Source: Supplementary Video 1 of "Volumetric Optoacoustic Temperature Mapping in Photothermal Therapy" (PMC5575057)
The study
The authors develop a way to estimate 3D temperature maps during laser heating from optoacoustic (OA) images, whose signal depends on temperature, combined with a heat-diffusion model.

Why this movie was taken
To try the method in real, heterogeneous tissue. A dead mouse, initially at 22 °C, lies supine with an 830 nm heating fibre inserted rectally; the fibre tip is approximately at the centre of the imaged volume. The OA laser (also 830 nm) illuminates the back. Heating is stopped after 36 s; imaging covers 120 s. Left box: reconstructed OA signal (black-red-yellow-white, 0 to 1 a.u.). Right box: estimated temperature (black-blue-cyan-magenta-pale pink, 0 to 50 °C; probably the rise above baseline, but the label does not say). Voxels above 20% of the maximum OA signal are read directly; the rest come from the diffusion model. A clock in seconds is printed at first; the last frame shows only the right-hand box, from another angle, without a clock. No scale bar; resolution about 150 µm.

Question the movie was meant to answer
How do the OA signal and the estimated temperature vary across the volume and over time during and after laser heating?

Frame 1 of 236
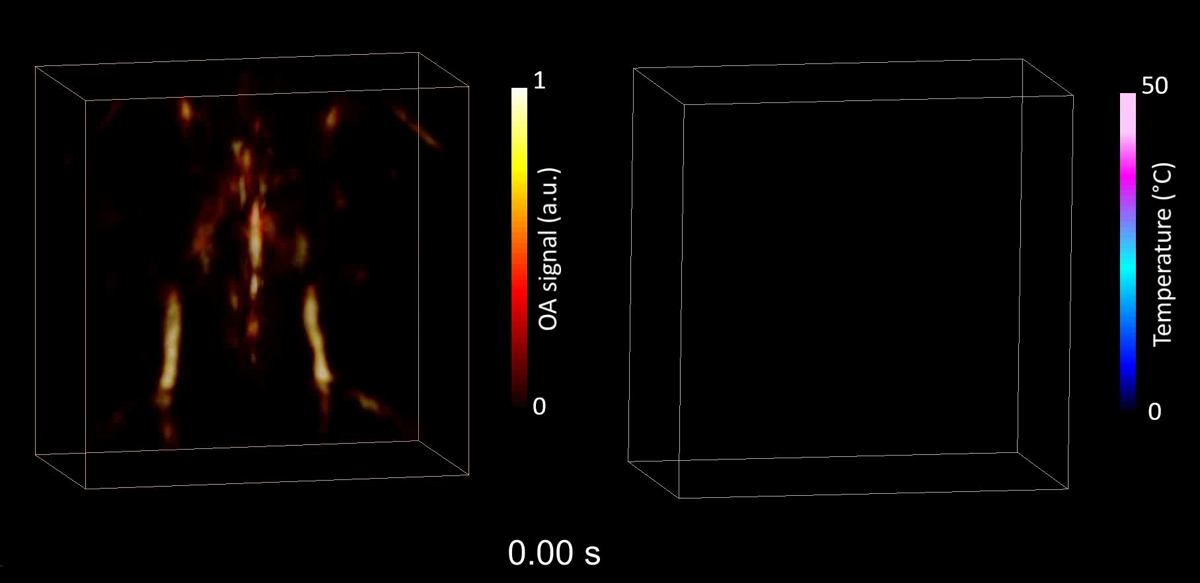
The system is the lower back and pelvis of a dead mouse, where blood-filled vessels run through muscle, bone and gut wall. Haemoglobin in the retained blood is probably the main absorber at 830 nm. Each laser pulse warms it slightly, and its brief expansion sends out ultrasound. That response strengthens as water-rich tissue warms, because thermal expansion and sound speed rise, so blood left in the vessels can act as a built-in thermometer.

In a living mouse, flowing blood would carry heat away and vessels would dilate. Here circulation and thermoregulation have stopped, so heat from the rectal fibre should spread mainly by conduction. The experiment asks how far and how fast it does so, and how the tissue cools after 36 s.

At 0.00 s the tissue is at its uniform 22 °C baseline. The strongest absorbers are a beaded midline row, probably vessels along the spine, and two elongated, paired structures flanking it, probably larger pelvic vessels. The tissue between them gives little signal, so its temperature will have to come from the diffusion model. The temperature map is empty; tissue at 22 °C should register on an absolute scale, which favours reading the map as the rise above baseline.

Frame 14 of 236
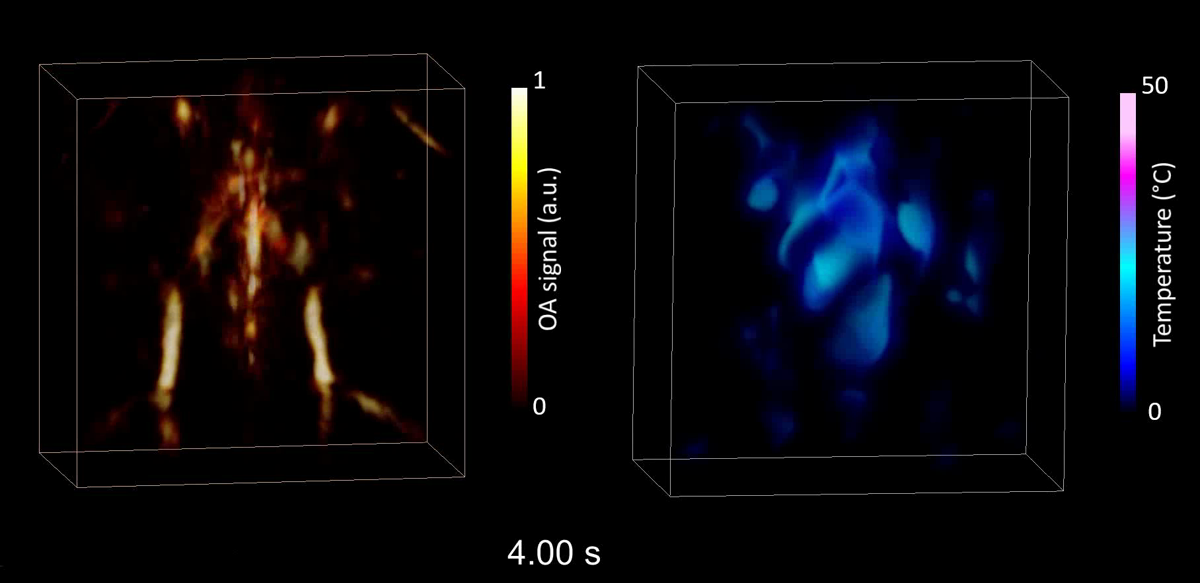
The tissue around the fibre tip has begun to warm, probably because blood and gut wall absorb the scattered 830 nm light where it lands. The temperature map is still blank at 1.30 s. At 1.60 s faint heat along the midline and separate lateral islands appear together, then strengthen quickly until about 3 s and more slowly after that. The brightest central patch now reads very roughly 15 to 20 °C on the scale.

Conduction through soft tissue covers only about a millimetre in 4 s, so it probably cannot have carried heat from the tip to the outer islands. Light scattered from the tip could warm several absorbers at once. The islands could also be artefacts of the estimate where signal is weak.

Midline vessels gain OA signal by 1.30 s, as warming blood should. The paired pelvic vessels and a thin vessel near the edge of the volume brighten too, yet the map shows almost no heat in them. Some of the gain may therefore reflect changing illumination or display scaling rather than temperature.

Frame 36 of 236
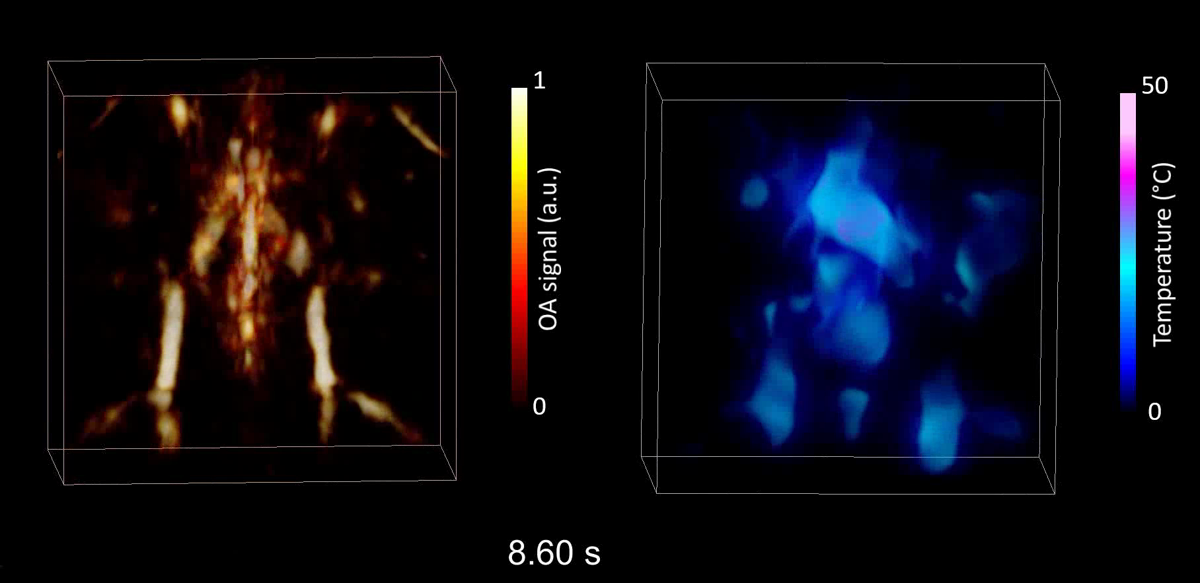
The heated tissue is settling into a new pattern, with a main hot zone along the midline and a cooler second zone beyond the volume's centre, as expected if the gut wall and retained blood keep absorbing light faster than conduction carries heat away. The route there is not smooth. The central patches and lateral islands weaken abruptly between 4.0 and 4.6 s, then a broad midline patch strengthens from about 5.6 s and gains a hotter core by 7.8 to 8.6 s, very roughly 25 °C on the scale. The patch that was brightest at 4 s does not lead this recovery.

With the laser on and no blood flow, millimetre-wide tissue could not cool that much in half a second, so the dip is probably an error in the estimate. The lens-shaped lateral island also fades and is almost gone by about 7 s, which strengthens my suspicion that some islands are artefacts.

Tissue near the far ends of the paired pelvic vessels now also reads warm. It begins to brighten during the dip itself and rises mostly between 5 and 7 s. That is too distant for conduction; scattered light absorbed by their blood could contribute, but light should weaken with distance, so illumination drift misread as heat remains plausible.

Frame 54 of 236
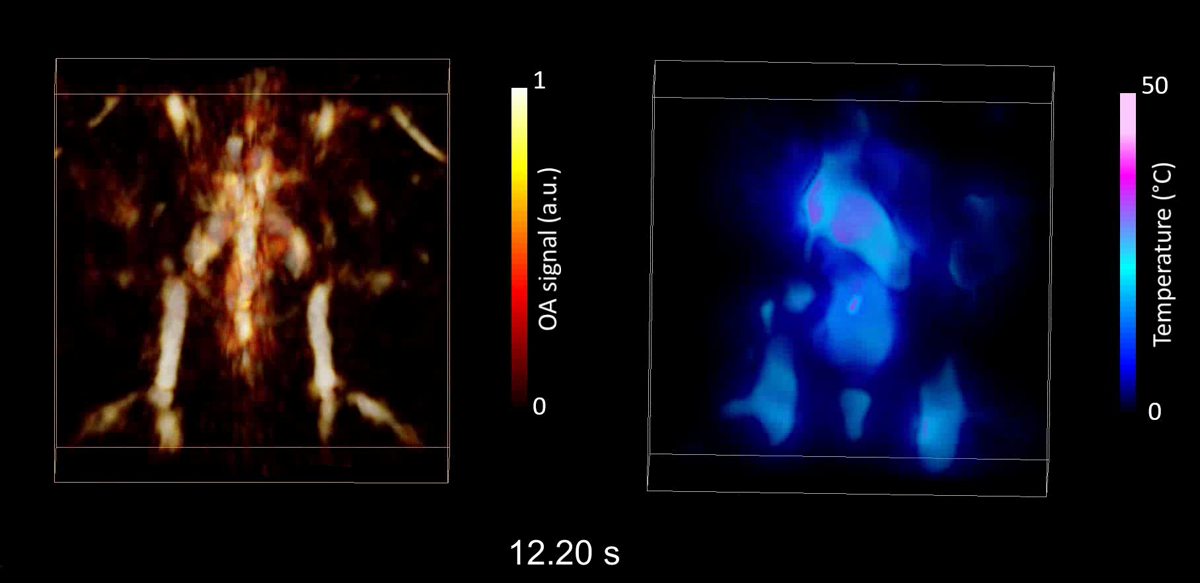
Tissue along the midline keeps absorbing light faster than it loses heat, in two warm zones on either side of the volume's centre, where the tip should be. The larger zone's core widens slightly to about 11 s, then mostly holds, while a narrow hot streak forms on its flank from about 9 s. The other zone becomes smoother, and a tiny spot in it turns from faint to distinctly hot by 12.2 s, perhaps a small blood-filled vessel absorbing more than its surroundings.

Cores read very roughly 25 to 30 °C. If this is a rise, that tissue is near 50 °C, about where coagulation begins in other tissues and OA signal stops scaling linearly with temperature (PMC10203775).

The midline vessels' OA signal strengthens, as expected for warming blood. The trunks of the paired pelvic vessels brighten modestly because they are already close to the top of the display range, while their side branches brighten clearly. The thin vessel near the volume's edge also brightens, although the map shows no heat there, so the gain is not purely thermal.

A small round lateral island strengthens, then vanishes by 11 s, and the larger one on the other side fades by 12.2 s. With the laser on, real cooling there is unlikely, so estimate error remains the better explanation.

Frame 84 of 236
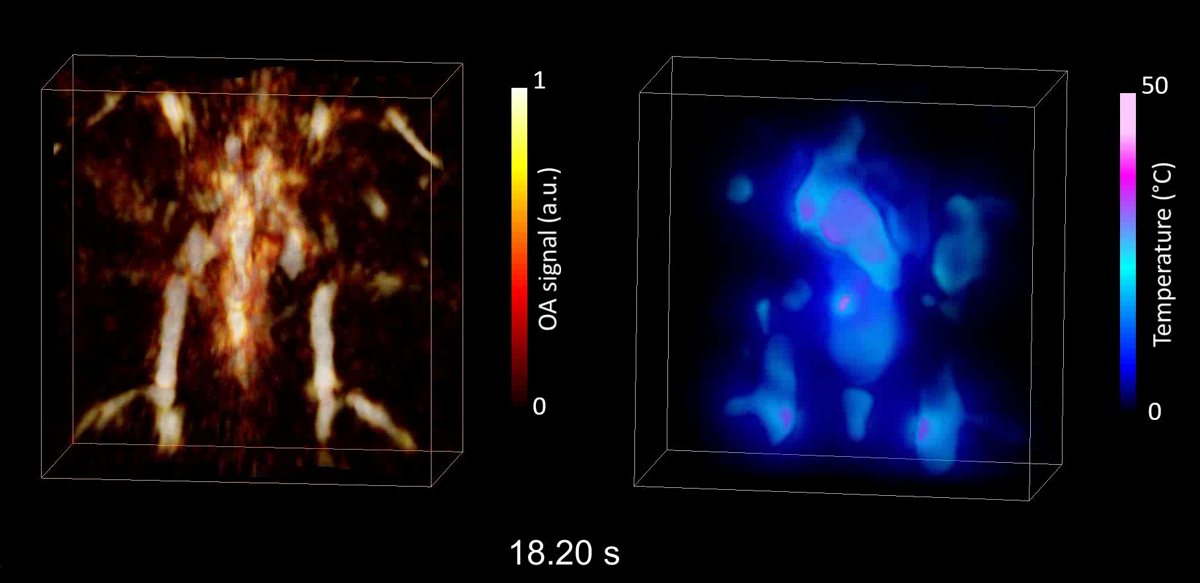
The midline tissue is still gaining heat faster than it loses it, now slowly and locally. The main zone's core extends along its length, with a second warm patch by about 15 to 16 s. The tiny spot in the other zone becomes the hottest point, very roughly 30 to 35 °C on the scale, and gains a warm rim. That fits a small strong absorber heating its neighbours, since conduction can cover 2 to 3 mm in 18 s. The faint halo between zones also deepens, although there it probably comes mostly from the diffusion model.

The midline vessels' OA signal becomes stronger and fuller, as warming blood predicts. Hot spots also grow where the paired pelvic vessels branch, on one side from about 13 s and then on the other, and the side branches gain OA signal with them. That would fit warming blood, but the edge vessel without mapped heat brightens as well, so some of the gain is shared across the volume and heat in the pelvis remains uncertain.

The large lateral island recovers from about 14 s, and the small round one on the opposite side reappears. Steady heating would not switch tissue off and on; voxels crossing the 20% threshold might.

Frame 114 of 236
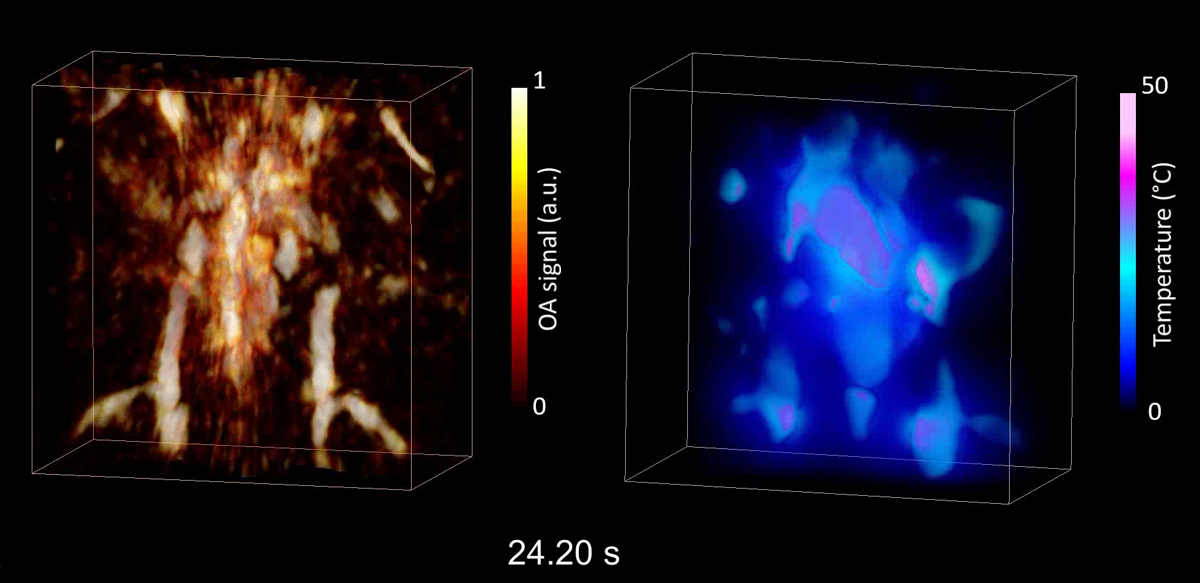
The midline tissue is still gaining heat with the laser on. The main zone's hot core spreads along its length until, by about 24 s, its two patches form one elongated core, still very roughly 30 °C on the scale. That steady, local growth is what continued absorption plus conduction over a millimetre or two should give. The midline vessels' OA signal strengthens a little further, and a rounded structure beside them brightens, consistent with warming blood, although the edge vessel without mapped heat also gains.

The tiny hot spot and its warm rim instead fade from about 21 to 22 s, while the rest of its zone stays warm. A heated absorber should not cool then, so its earlier reading becomes less trustworthy; its blood may have moved or changed absorption, or its reading was an error.

The large lateral island's inner edge becomes the hottest point, very roughly 35 °C. In this projection it lies well to the side of the midline zones, but its depth is unknown. The islands on both sides weaken around 22 to 23 s and strengthen together by 24.2 s, and the streak on the main zone's flank dims and recovers with them. This suggests a shared error, perhaps fluctuating illumination, alongside threshold crossing.

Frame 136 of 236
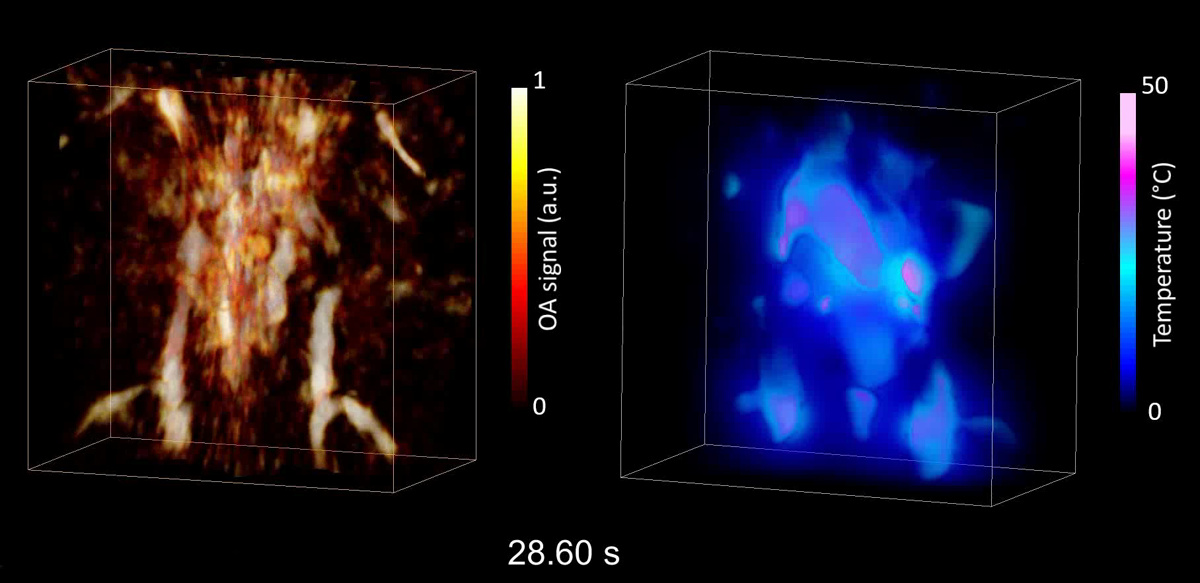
The midline tissue is approaching a balance, with absorbed laser power nearly matched by heat conducted into cooler surroundings. The main zone's elongated core hardly changes, still very roughly 30 °C on the scale, while the streak on its flank grows and a round patch beside the other zone gains a warmer centre. The pelvic patches widen their hotter centres on both sides. The tiny spot that had faded warms again after about 25 s, so its loss was probably not lasting damage to that absorber; fluctuating estimation is likelier.

The hottest point dips by about 26 s and then recovers to very roughly 35 °C, with a broader halo that meets the main zone by about 27 to 28 s. Conduction around a small strong absorber could do this, but the diffusion model may supply much of that bridge. This point shifts against the core as the view turns, so they lie at different depths.

OA signal is no longer rising overall: it dips slightly across the volume by about 28 s, and the rounded structure beside the midline dims, without matching cooling in the map. Fluctuating light delivery or changed overlap in the turning view probably contributes. The small round island on the opposite side fades despite continued heating, again suggesting estimate error.

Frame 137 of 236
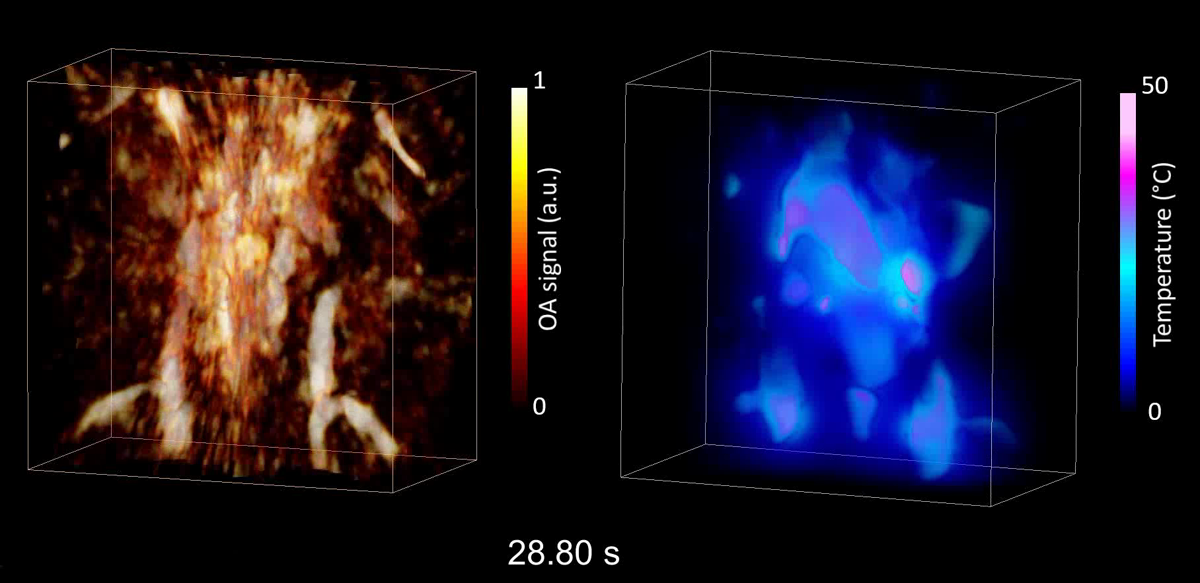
The tissue's temperature should barely change in this 0.2 s. At the average heating rate so far, the hottest tissue would gain only a few tenths of a degree, and conduction would carry heat roughly a third of a millimetre. The temperature map agrees: the main core, the hottest point and the pelvic patches all hold.

The OA signal nevertheless jumps throughout the volume. Weak signals around the vessels roughly double in displayed brightness, the midline, the rounded structure beside it, the pelvic side branches and the edge vessel all brighten, and the pelvic trunks gain least, probably because they are already near the top of the display range. In water-like tissue OA signal rises only about 4% per degree from 22 °C (calculated from the relation in PMC10203775), so warming cannot explain this. Blood movement or coagulation in one vessel would be local, whereas this gain is shared. A stronger imaging-laser pulse or a change in display gain is therefore most likely. The steady map suggests that the estimate is smoothed over time or does not follow this jump.

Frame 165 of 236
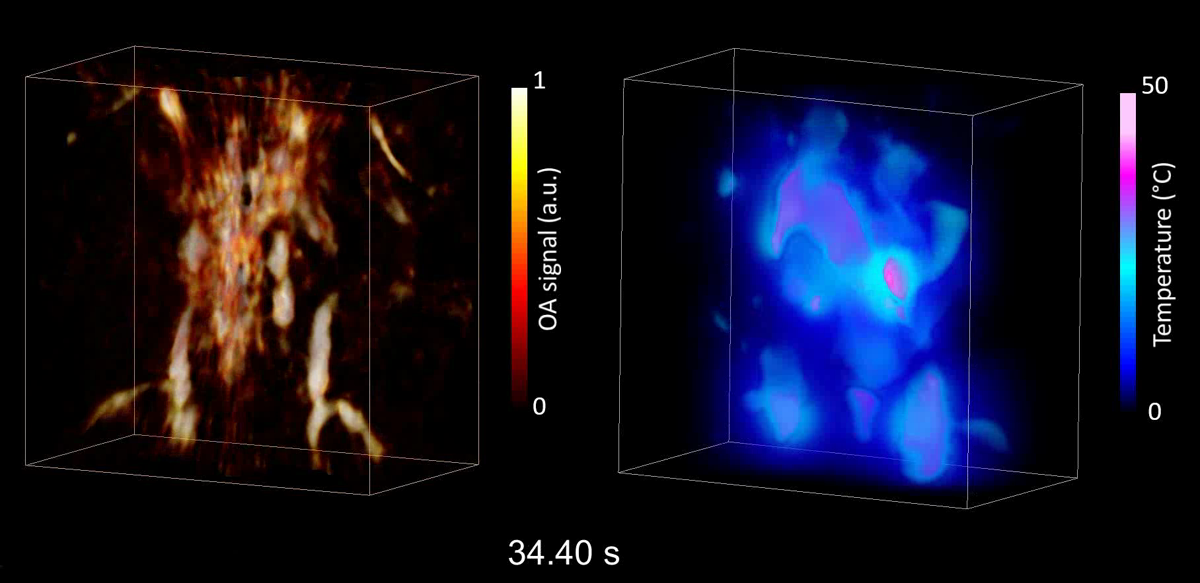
The heated tissue is still gaining heat until about 33 s, then its hottest areas begin to contract although the stated heating has not ended. The main zone's core merges with the hot streak on its flank into one broader hot region, and the neighbouring round patch spreads while its centre becomes less distinct. The hottest point strengthens from very roughly 35 to nearly 40 °C and enlarges until about 33.6 s, so absorption there still exceeded loss; by 34.4 s it has shrunk slightly. The hotter centres of the pelvic patches spread to about 31 s on one side and 33 s on the other, then retreat while their outer rims remain. Conduction over 1 to 2 mm and the diffusion model could both supply the smooth spread.

The OA signal holds until about 32 s and then falls throughout the volume: in the midline, in the pelvic trunks and branches, and in the edge vessel where no heat is mapped. A fall shared by heated and unheated vessels is not what local cooling predicts, so weaker imaging light or a changed display scale is more likely. Because the map's hottest areas turn over about a second later, the estimate may be following that fall. A clock offset from the true end of heating could also contribute. A dark gap opening along the midline may simply be weakly absorbing tissue thus exposed.

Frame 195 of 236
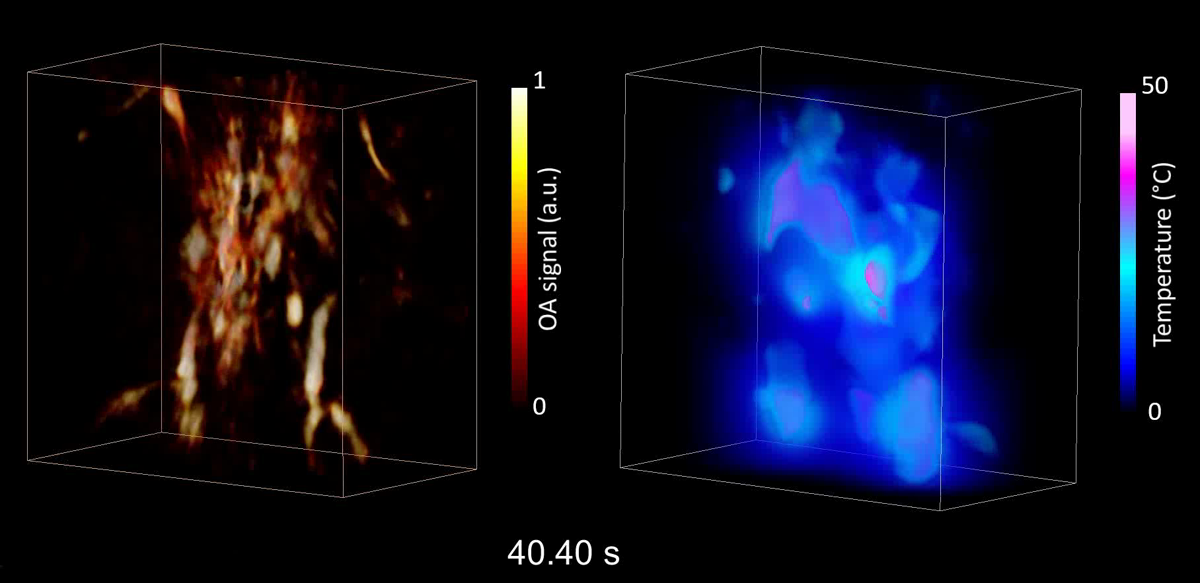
The heated tissue should now be starting to cool, because the laser stopped at 36 s and absorbed light no longer replaces the heat conducted away; without blood flow, conduction is nearly the only route out. The map shows no sharp drop at switch-off. Its hottest areas contract most between about 33.5 and 36 s, then more slowly, so the estimate's turnover comes before the stated end of heating. The broad main zone shrinks somewhat in that first phase but keeps a core of very roughly 30 °C to 40.4 s, as a region several millimetres wide should. The round patch beside it dims slightly, the bright rim around the hottest point contracts, and both pelvic patches lose most of their hotter centres, as expected where steep gradients relax first.

The hottest point itself begins to cool late, from nearly 40 °C at switch-off to very roughly 36 °C, and its hottest part shrinks. A small absorber could lose heat faster than that, so it may be broader than it looks or its estimate may lag.

OA signal fades further in all vessels, and the elongated structure beside the midline shrinks to short segments. Cooling blood would contribute, but the edge vessel without mapped heat fades too, so falling light delivery or a display change remains likely.

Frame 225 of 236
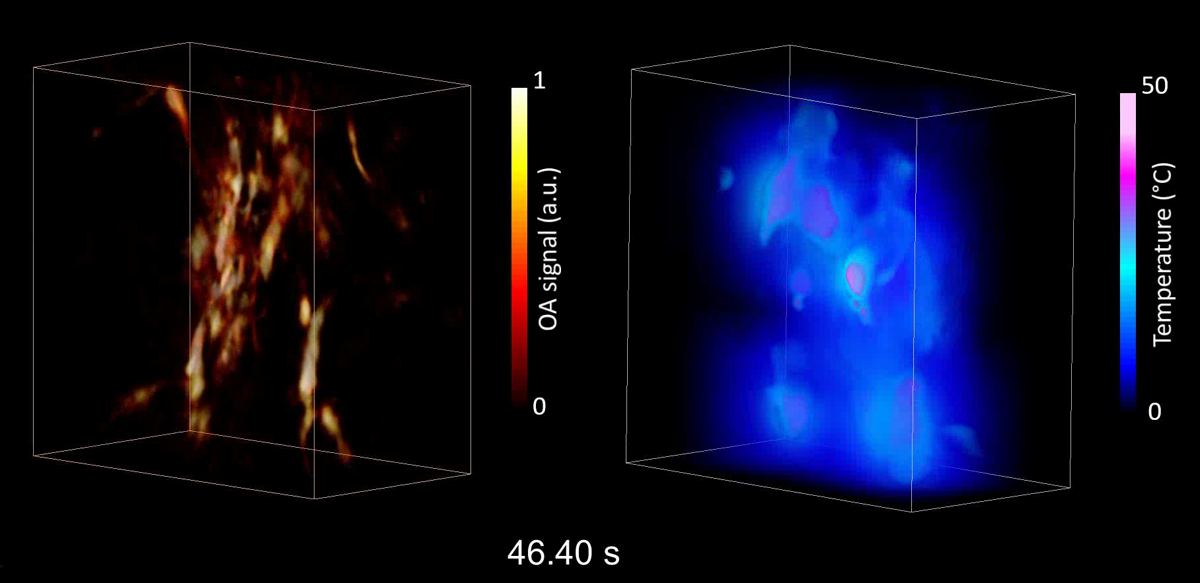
The heated tissue is now cooling at its centres while its surroundings warm, as expected when conduction redistributes stored heat after the laser stops. The main zone's broad core breaks into two smaller remnants, mostly by about 43 s, and the neighbouring round patch shrinks to a faint remnant. Meanwhile the surrounding halo widens and partly fills the cool gap toward the pelvic patches, whose edges blur. Conduction can cover 2 to 3 mm in the 10 s since switch-off, which fits, although the diffusion model probably supplies much of the halo.

The break-up is not purely gradual, however. The main core, the round patch and the tiny spot's surroundings all drop within about half a second from 41.4 s, too fast for conduction across millimetres. As the OA signal weakens, voxels may be falling below the 20% threshold and passing to the diffusion model together.

The hottest point's rim narrows and its centre cools from very roughly 36 to 33 °C, with flickers on the way, so it follows the general cooling. OA signal also flickers, weaker around 42 to 43 s, briefly stronger near 44.6 s and weaker again, in both midline and pelvic vessels. Passively cooling blood cannot do this, so fluctuating light delivery or display scaling adds to the longer decline. The lateral island's curved edge comes and goes too, supporting threshold crossing.

